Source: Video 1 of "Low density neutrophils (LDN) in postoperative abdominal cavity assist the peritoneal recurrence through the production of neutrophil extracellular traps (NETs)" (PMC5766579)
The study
The authors collect low density neutrophils from abdominal washings of patients after gastric cancer surgery, and test whether they release neutrophil extracellular traps (NETs, fibres of extracellular DNA) and how human gastric cancer cells behave with them.

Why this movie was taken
It follows a co-culture over time. By the paper's protocol, neutrophils were cultured for 2 h on a poly-L-lysine coated plate, tumour cells were added for 5 min, the wells were washed, and culture continued in DMEM with 10% serum. Green is presumably SYTOX green, a DNA dye that does not cross intact membranes, so it marks extracellular DNA and dead-cell nuclei. The magenta-white image shows the cells; whether it is transmitted light, the red tumour-cell dye PKH26 or both is not stated. The tumour line is not given for this file (MKN45 or OCUM-1 is likely). Single panel. The printed clock runs from 00h00min to 55h24min, about 12 min per distinct frame. No scale bar.

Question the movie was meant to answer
What happens over time to the tumour cells and to the green signal in this co-culture?

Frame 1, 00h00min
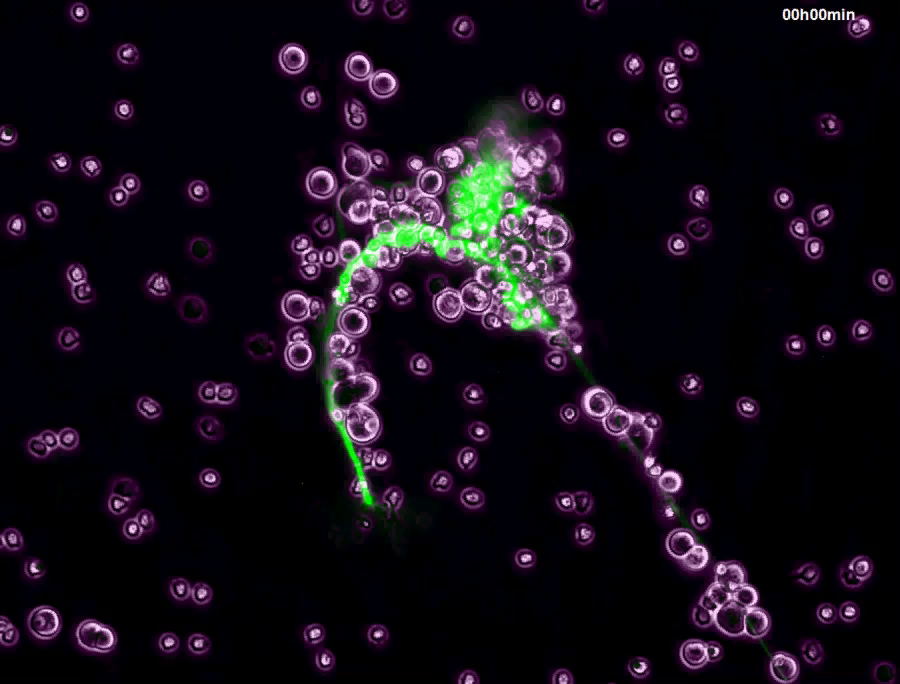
Neutrophils from the patient's abdominal washings have already released DNA here, and cells are held along it before the long culture begins. In other work, neutrophils making NETs unpack their chromatin, coat it with granule proteins such as elastase and expel it as sticky fibres that can trap bacteria and circulating tumour cells. The many small, separate round cells are probably neutrophils on the poly-L-lysine. Almost none takes up the presumed SYTOX green, so their membranes are intact and only a minority seems to have supplied the DNA.

That DNA forms a dense core with a curved cable and a thinner, fainter strand running from it, far longer than any cell, which fits extracellular chromatin better than single dead nuclei. Within the core, though, dead cells could add to the signal. The larger round cells, probably tumour cells, crowd the core and sit like beads along both strands, while few lie elsewhere. After 5 minutes of contact and a wash, this suggests that the DNA retained them, although clumping could contribute. Most of those that can be resolved exclude the dye and are still rounded, so they look alive but unspread.

The experiment now asks whether the trapped tumour cells die, escape or grow, and whether the DNA scaffold lasts.

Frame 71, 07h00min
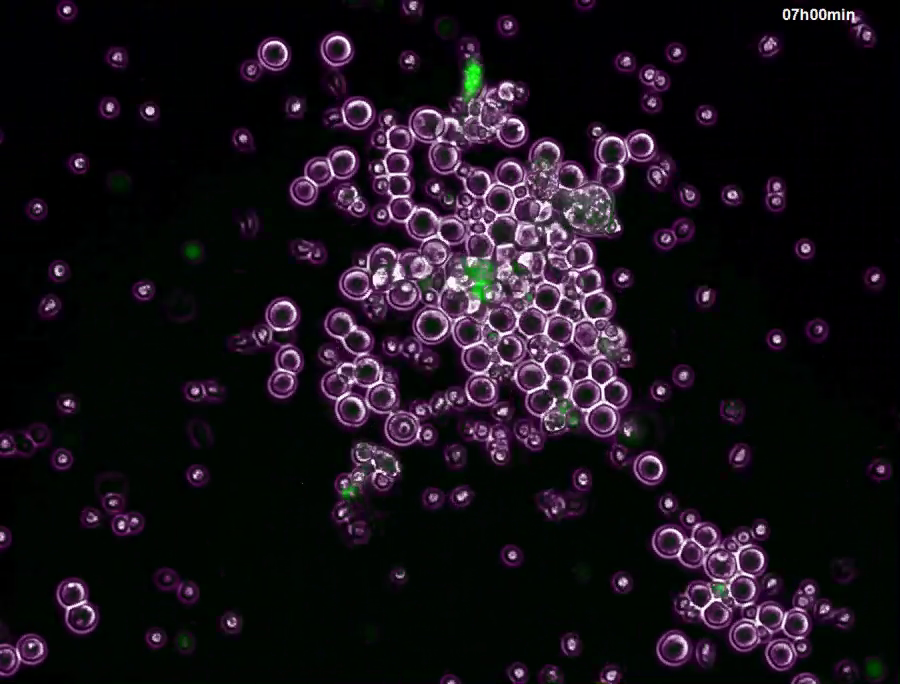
The DNA scaffold breaks up within hours, yet the tumour cells it held survive, stay together and begin to divide. The cable breaks and shortens, the thin strand fades, and at least three quarters of the dye signal is gone by about 3.5 h. Nucleases are a likely cause, since serum contains DNase I, though cells could also pull DNA into clumps or engulf it. One piece condenses at the core's edge at about 2 h and stays bright while it travels roughly eight to nine tumour-cell diameters, to beyond the cluster, by 6.5 h. This argues against simple dye fading; motile cells may be dragging it.

As the DNA goes, the piled tumour cells settle into a flat sheet, pressed into near-polygonal outlines where they touch, which suggests that cell-cell adhesion is taking over from the DNA. The string along the thin strand gathers into the main sheet and a separate island. Unpiling explains most of the sheet's larger area, but growth has started: two single cells away from the DNA, one beside the cluster and one at the lower left, each split into a touching pair at about 4.8 to 4.9 h.

Most tumour cells still exclude the dye, so the NETs have not killed them widely. One beside the first dividing cell blebs and shrivels from about 4.5 h without taking up dye at first, probably by apoptosis, so the dye misses some early deaths.

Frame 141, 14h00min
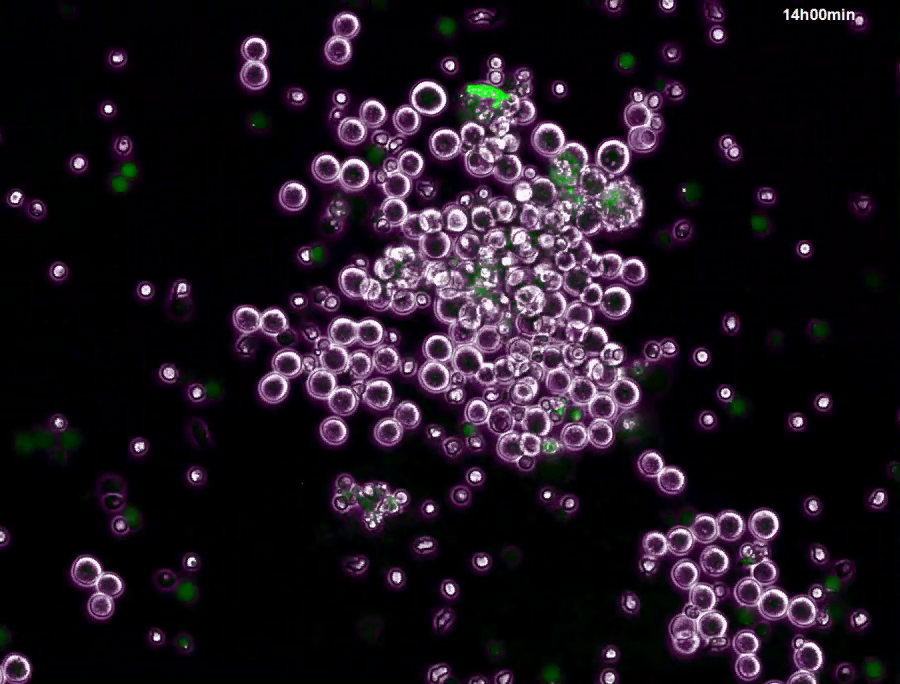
The tumour cells keep dividing after NET capture. Beyond the cluster's upper-left edge, two more single cells each become a touching pair of smaller cells, at about 8.5 and 9.3 h. By 14 h the single cell between the main cluster and the satellite island has become a pair, and the lower-left pair has become a trio. Division probably also adds cells to the main cluster, where crowding and piling hide individual events.

The satellite island loosens gradually from about 9 to 12 h and opens into chains, so its cells are not tightly joined. The main sheet stays polygonal until 12.8 h; then cells across the whole field look rounder and brighter within one 6-minute step. That is probably a change of focus or exposure, or a disturbance of the dish, so it is weak evidence that adhesion was lost.

The core's remaining DNA thins to specks, while the compact piece at the cluster's edge stays bright. Among the scattered neutrophils, faint, round, dye-positive bodies become about three times as common without new fibres. This suggests that short-lived neutrophils are dying and becoming leaky rather than rebuilding NETs. The dye-positive granular clumps keep changing shape, probably as dying cells break down, although phagocytes could contribute.

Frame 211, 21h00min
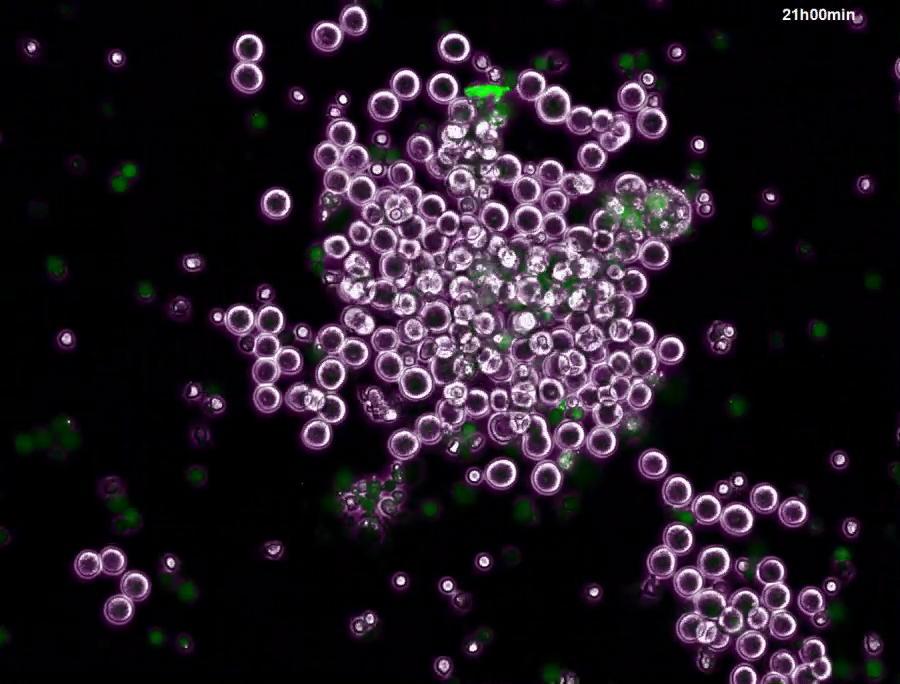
The tumour cells keep multiplying after losing most of the DNA that held them, and one giant cell divides abnormally. The isolated trio becomes a quartet by about 16.4 h, and a cell in the chain above the dye-positive masses becomes two at about 17 h. In the same chain a giant cell, roughly a third wider than its neighbours, is intact at 20.8 h and within 6 minutes breaks into what look like three overlapping cells. A multipolar division is the likeliest reading, as expected of a polyploid cell with extra spindle poles, although an overlying cell could add to the count.

The main cluster fills its gaps, and the lower colony gains cells while its chain extends toward the cluster; migration and unpiling probably contribute too. Most tumour cells remain round and exclude the dye, so proliferation does not require them to spread. Some gastric cancer lines, including MKN45, naturally grow in this loosely attached form.

Two granular, dye-positive masses merge by about 20 h at the cluster's edge, probably pushed or carried outward by surrounding cells. Meanwhile, the intact neutrophils between colonies fall by about half, consistent with death, although some may have moved or detached. The bright DNA remnant persists while growth continues around it, showing that DNA clearance is uneven; dense packing may shield it from nucleases.

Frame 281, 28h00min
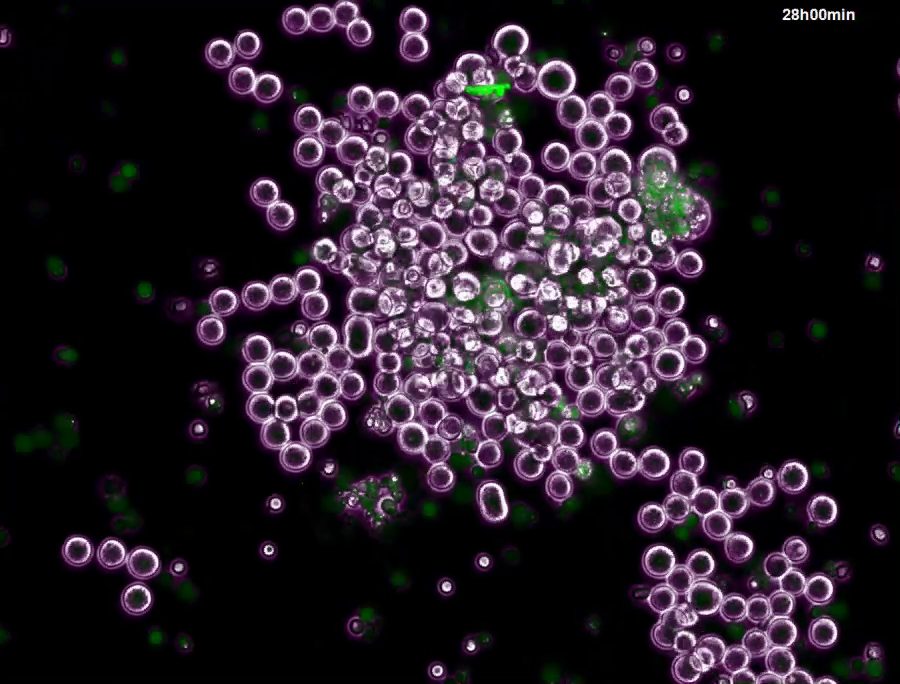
The tumour cells keep proliferating, seen most clearly in families outside the crowded cluster. The single cell beside the main cluster becomes a pair by about 23 h, and the pair beyond its upper-left edge becomes four cells by about 25 h. A neighbouring pair has become a chain of four by 28 h. The giant cell's fragments separate into three round, dye-free cells by about 22 h, so its apparently three-way division gave living products. The lone quartet has not divided again, so division is not synchronous.

The main cluster and lower colony are joined by a chain of cells from about 24.5 h, helped by a large cell that divides in the gap; displacement and migration could also contribute. The cluster's interior also piles up further, suggesting that cells are crowding into layers.

Cytokinesis seems to reverse in one cell just below the main cluster. It divides into two touching round cells at about 23.5 h, but their outlines blend into a dumbbell by about 25 h and a smooth capsule by 25.7 h, which persists at 28 h. The furrow may have reopened, or the daughters may press together so tightly that no boundary shows.

Some isolated neutrophils are replaced, almost in place, by faint dye-positive bodies, strengthening the case for death over departure. The granular mass becomes more compact and more strongly stained, while the bright DNA remnant persists.

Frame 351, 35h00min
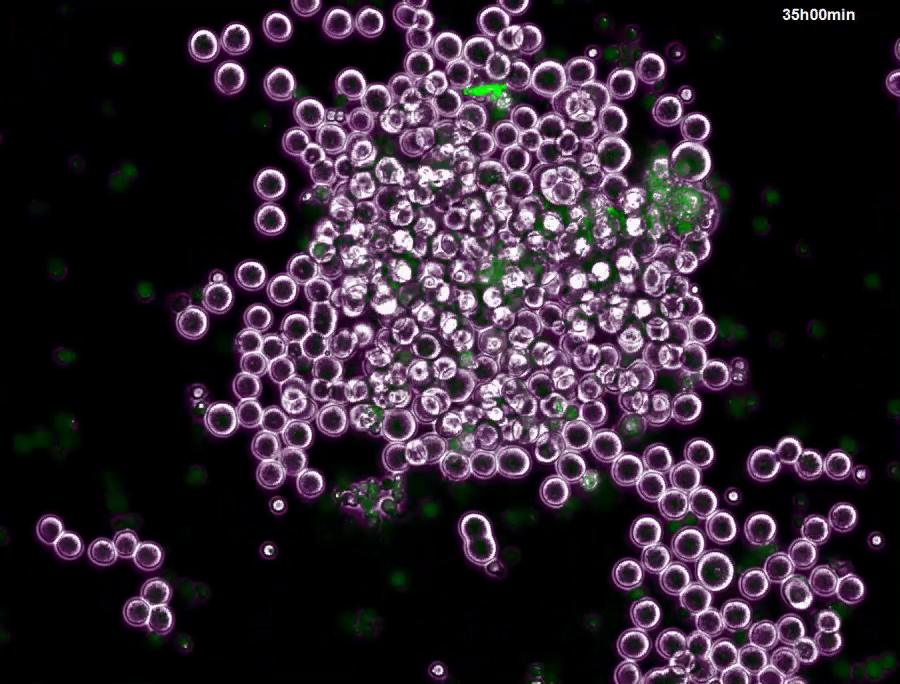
The tumour cells keep a steady division pace, best seen in the lone quartet that had paused by 28 h. It has five cells by about 30.2 h, six by about 31.8 h and eight by 32.7 h. Each cell has divided once, so these relatives are loosely in step although separate families are not. Four cells were present by 16.4 h, so doubling took roughly 16 h, with no visible DNA fibres around them.

The main cluster's interior becomes more crowded and refractile, and its outline fills in. Added cells seem to be stacking as well as spreading outward. Weak dye-positive patches within it probably mark dying cells or residual DNA, but most cells still exclude the dye.

The capsule below the cluster, made of two daughters that had blended together, shortens to an oval by about 33.4 h. A waist then returns at 34 h, and two lobes are clear by 35 h. The daughters are thus resolving more than 10 h after they first appeared, which suggests impaired or delayed cytokinesis; tight sticking of an already divided pair remains possible.

Intact neutrophils dwindle to a small fraction of their early number, while the bright DNA remnant holds its place.

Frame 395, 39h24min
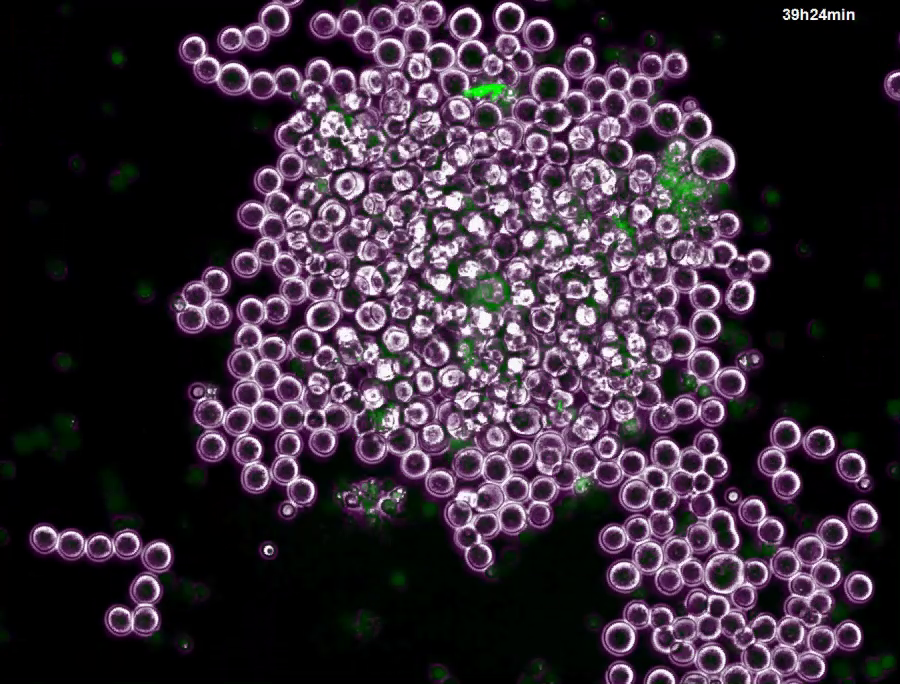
Proliferation is now knitting separate tumour families into one mass. The left-edge pair beside the main cluster becomes four cells by about 38.6 h, and the chain of four above the lower colony gains a fifth at about 38.8 h. The lower-left octet still has eight cells but links into one continuous chain, so rearrangement and cell-cell contact contribute as well as division. Less than 7 h since its eighth cell appeared, this pause fits a roughly 15 h cycle.

The capsule below the cluster resolves into two rounded cells by about 36.5 h, and both then divide, at about 37.8 and 38.5 h. That is 14 to 15 h after the division at 23.5 h, so each daughter apparently kept its own normal cycle. This favours two tightly joined or late-separating cells over one lasting binucleate cell. The advancing cluster touches them by about 38.2 h. A pair in the lower colony now blends into a similar dumbbell, so this behaviour recurs.

An elongated cell at the cluster's left side rounds back into one large cell, through release of squeezing or perhaps failed cytokinesis. Very large undivided cells also persist and could be polyploid.

Dye-positive patches within the crowded interior suggest some local death or trapped DNA, but growth outpaces it. The bright DNA remnant stays put, and one isolated neutrophil gives way to a dye-positive body.

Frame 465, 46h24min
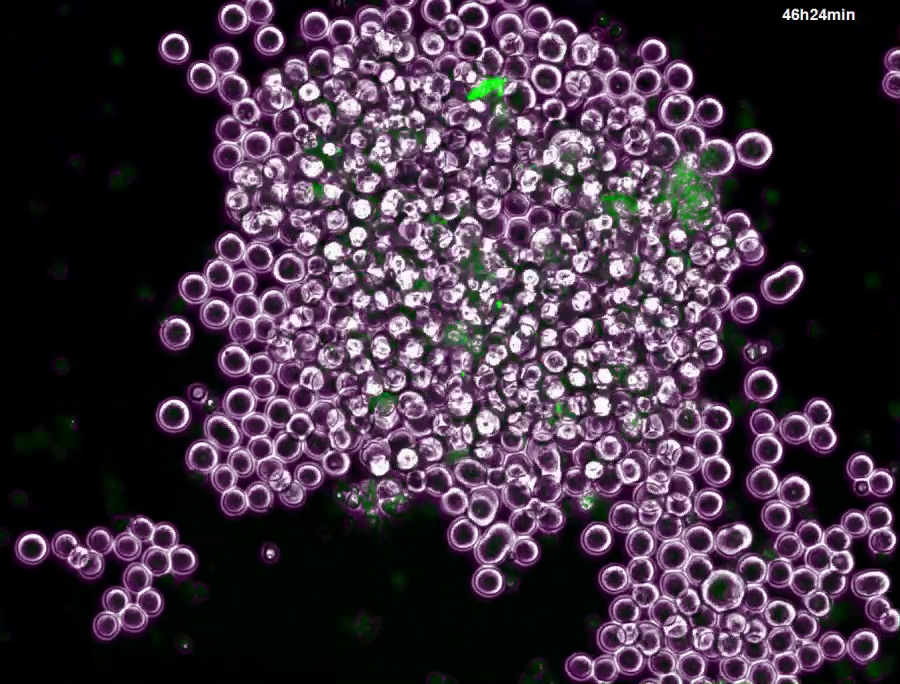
The tumour cells have entered another round of division, most clearly in the isolated lower-left family. It holds eight cells until about 43 h, then grows to about fifteen by 46.4 h, with some cells overlapping and one founder of the round still undivided. This comes 13 to 15 h after its previous burst, so the cycle has not visibly slowed despite the long loss of DNA fibres around these cells.

The large round cell at the main cluster's upper-right edge gives way to two by about 42.9 h, which later separate. It probably divided, so great size there did not mean permanent arrest. The giant cell in the lower colony remains undivided, and polyploidy is still possible for it.

Stacking now extends almost to the main cluster's margins, while its edge absorbs neighbouring chains and reaches the dye-positive debris below. Dye-positive patches inside shift without a sustained spread, suggesting that death stays local or that crowding cells move old DNA and debris. The bright remnant persists.

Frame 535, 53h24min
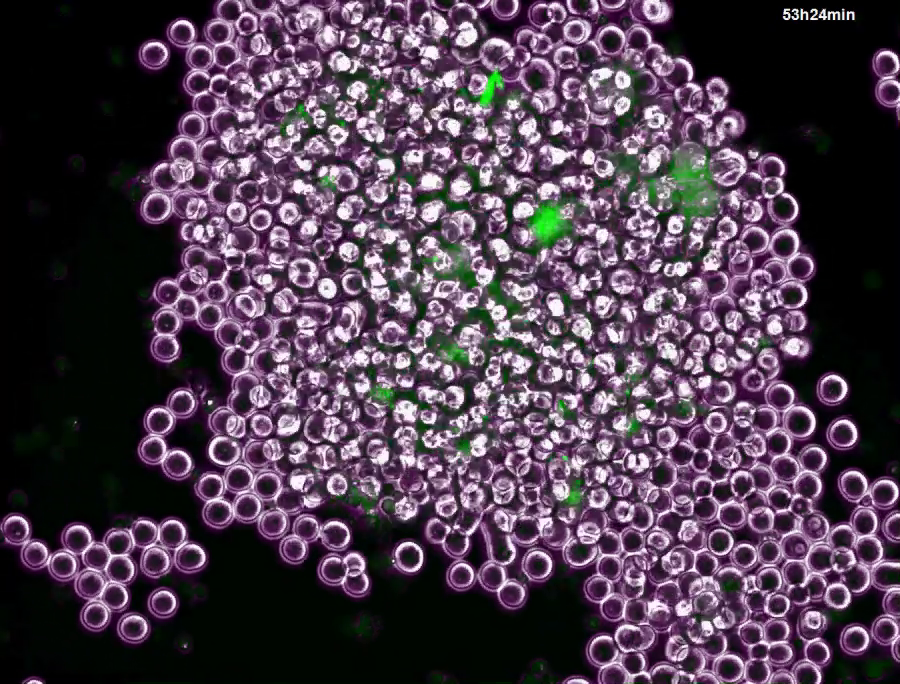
The tumour mass keeps growing while DNA becomes exposed in a new focus deep inside it. A faint dye-positive patch right of the centre appears by about 48 h, strengthens about fivefold by 51 h, and condenses by 52 to 53 h into a bright spot several cells wide. Tumour cells probably died or broke open there, perhaps because stacking limits oxygen and nutrients; gathering of old DNA or debris is also possible. A fresh NET seems less likely with so few intact neutrophils left, and no fibres appear.

Growth still dominates. The isolated lower-left family reaches sixteen cells by 47.3 h, completing the doubling from eight, then only enlarges and rearranges. The main cluster fuses broadly with the lower colony and spreads past the dye-positive mass that once marked its right edge.

Neighbouring cells climb onto the giant cell in the lower colony from about 48 h. Its outline still shows beneath them at about 52 h and is then hidden, so burial by stacking is the simplest reading; no division of it is seen. The old bright DNA remnant persists but turns by about 50 degrees between about 50.5 and 53 h, suggesting that the crowding cells are moving it.

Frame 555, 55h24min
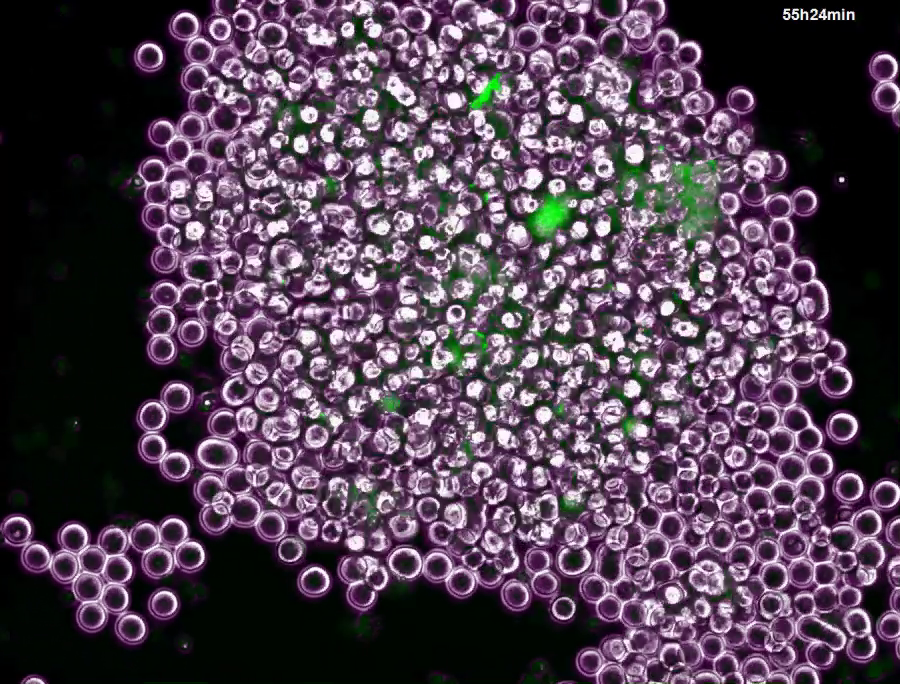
The tumour cells are still filling space as the recording ends, and death has not spread through the mass. Along its lower margin, stacked cells advance over the gap beside a dye-positive patch, while the right flank bulges outward. Division, piling and displacement probably all contribute. The lower-left family stays at sixteen cells, about 8 h after its doubling was completed, so it is only about halfway through another 15 h cycle.

The deep dye-positive focus stays bright and local, so whatever exposed that DNA has not triggered spreading lysis. The mass near the right edge looks looser and patchier, perhaps from DNA digestion or cells pushing through debris. The old compact remnant changes shape slightly but persists. Weaker interior patches vary, partly because stacked cells blur and hide them.

Overall, the tumour cells outlived most of the DNA that apparently captured them and multiplied for two days. Without a NET-free comparison, this movie shows that NET contact permits growth, not that it stimulates it.

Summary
Neutrophil DNA appears to capture tumour cells, which then outlive it. At 0 h, tumour cells line a dense DNA core, a cable and a thin strand, probably NETs. These long structures break up and most of the core's signal fades by about 3.5 h; serum DNase is a likely cause, but engulfment or clumping could contribute. The tumour cells settle into a flat sheet by 7 h, and most still exclude the dye. Single cells already divide at about 4.8 to 4.9 h. An isolated lower-left family then grows from four cells (16.4 h) to eight (32.7 h) and sixteen (47.3 h), one doubling per 15 to 16 h. The main cluster stacks, spreads and fuses with the lower colony through division, displacement and probably migration. Meanwhile scattered intact neutrophils fall from about eighty at 7 h to a handful by 39 h, some replaced by dye-positive bodies. Dye-positive DNA persists in one compact remnant and in local patches, including a deep focus appearing at about 48 h, without spreading death.

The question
The movie answers this partly. The tumour cells clearly survive and multiply: compare 14h00min, 35h00min, 46h24min and 55h24min, where the lower-left family gives the cleanest count. The extended DNA visible at 00h00min is mostly gone by about 3.5 h and absent at 14h00min; later signal lies in the remnant, debris, probable dead neutrophils and patches within the mass. Capture itself precedes the recording, so it is inferred from cells lining the DNA. This movie has no NET-free control and cannot show that NETs stimulate growth, although other work reports that they promote gastric cancer cell proliferation (PMC8866499). The same paper's Video 2, whose condition is not stated here, shows cells multiplying over 23.5 h with no visible neutrophils, which suggests that growth need not depend on NETs. The dye cannot separate NET DNA from DNA of dead cells, and it missed at least one early tumour-cell death, at about 4.5 h. The sudden rounding and brightening of all cells at 12.9 h is probably focus, exposure or handling, not biology.

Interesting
1. One DNA remnant condenses at about 2 h, travels eight to nine tumour-cell diameters by 6.5 h and then persists to the end, while the cable disappears within hours. Compaction or bound proteins may shield it from nucleases, and motile cells may have carried it. Persistence and movement are clear; the causes are guesses. Add DNase I late, label the neutrophils, and stain for citrullinated histone and elastase.

2. A deep dye-positive focus appears at about 48 h and condenses by 53 h. Stacking may starve cells and kill them locally, or old DNA may be gathered there. I am confident of the signal, but not of its source. Image in three dimensions with a hypoxia probe, a caspase reporter and separately labelled tumour nuclei.

3. Division is regular in timing but sometimes irregular in form. Relatives divide in bursts (four to eight cells between 30.2 and 32.7 h, eight to sixteen between 43.5 and 47.3 h). A giant cell splits into apparently three at 20.9 h. Another cell divides at 23.5 h, its daughters blend into one capsule by 25.7 h, part again from 34 h, and both divide at about 38 h, on schedule. Inherited cycle timing, polyploidy with extra spindle poles, and late separation of daughters could explain these. Confidence is good for the events, moderate for three-way division and low for the mechanism. Image a membrane marker with FUCCI and histone reporters, with and without NETs.

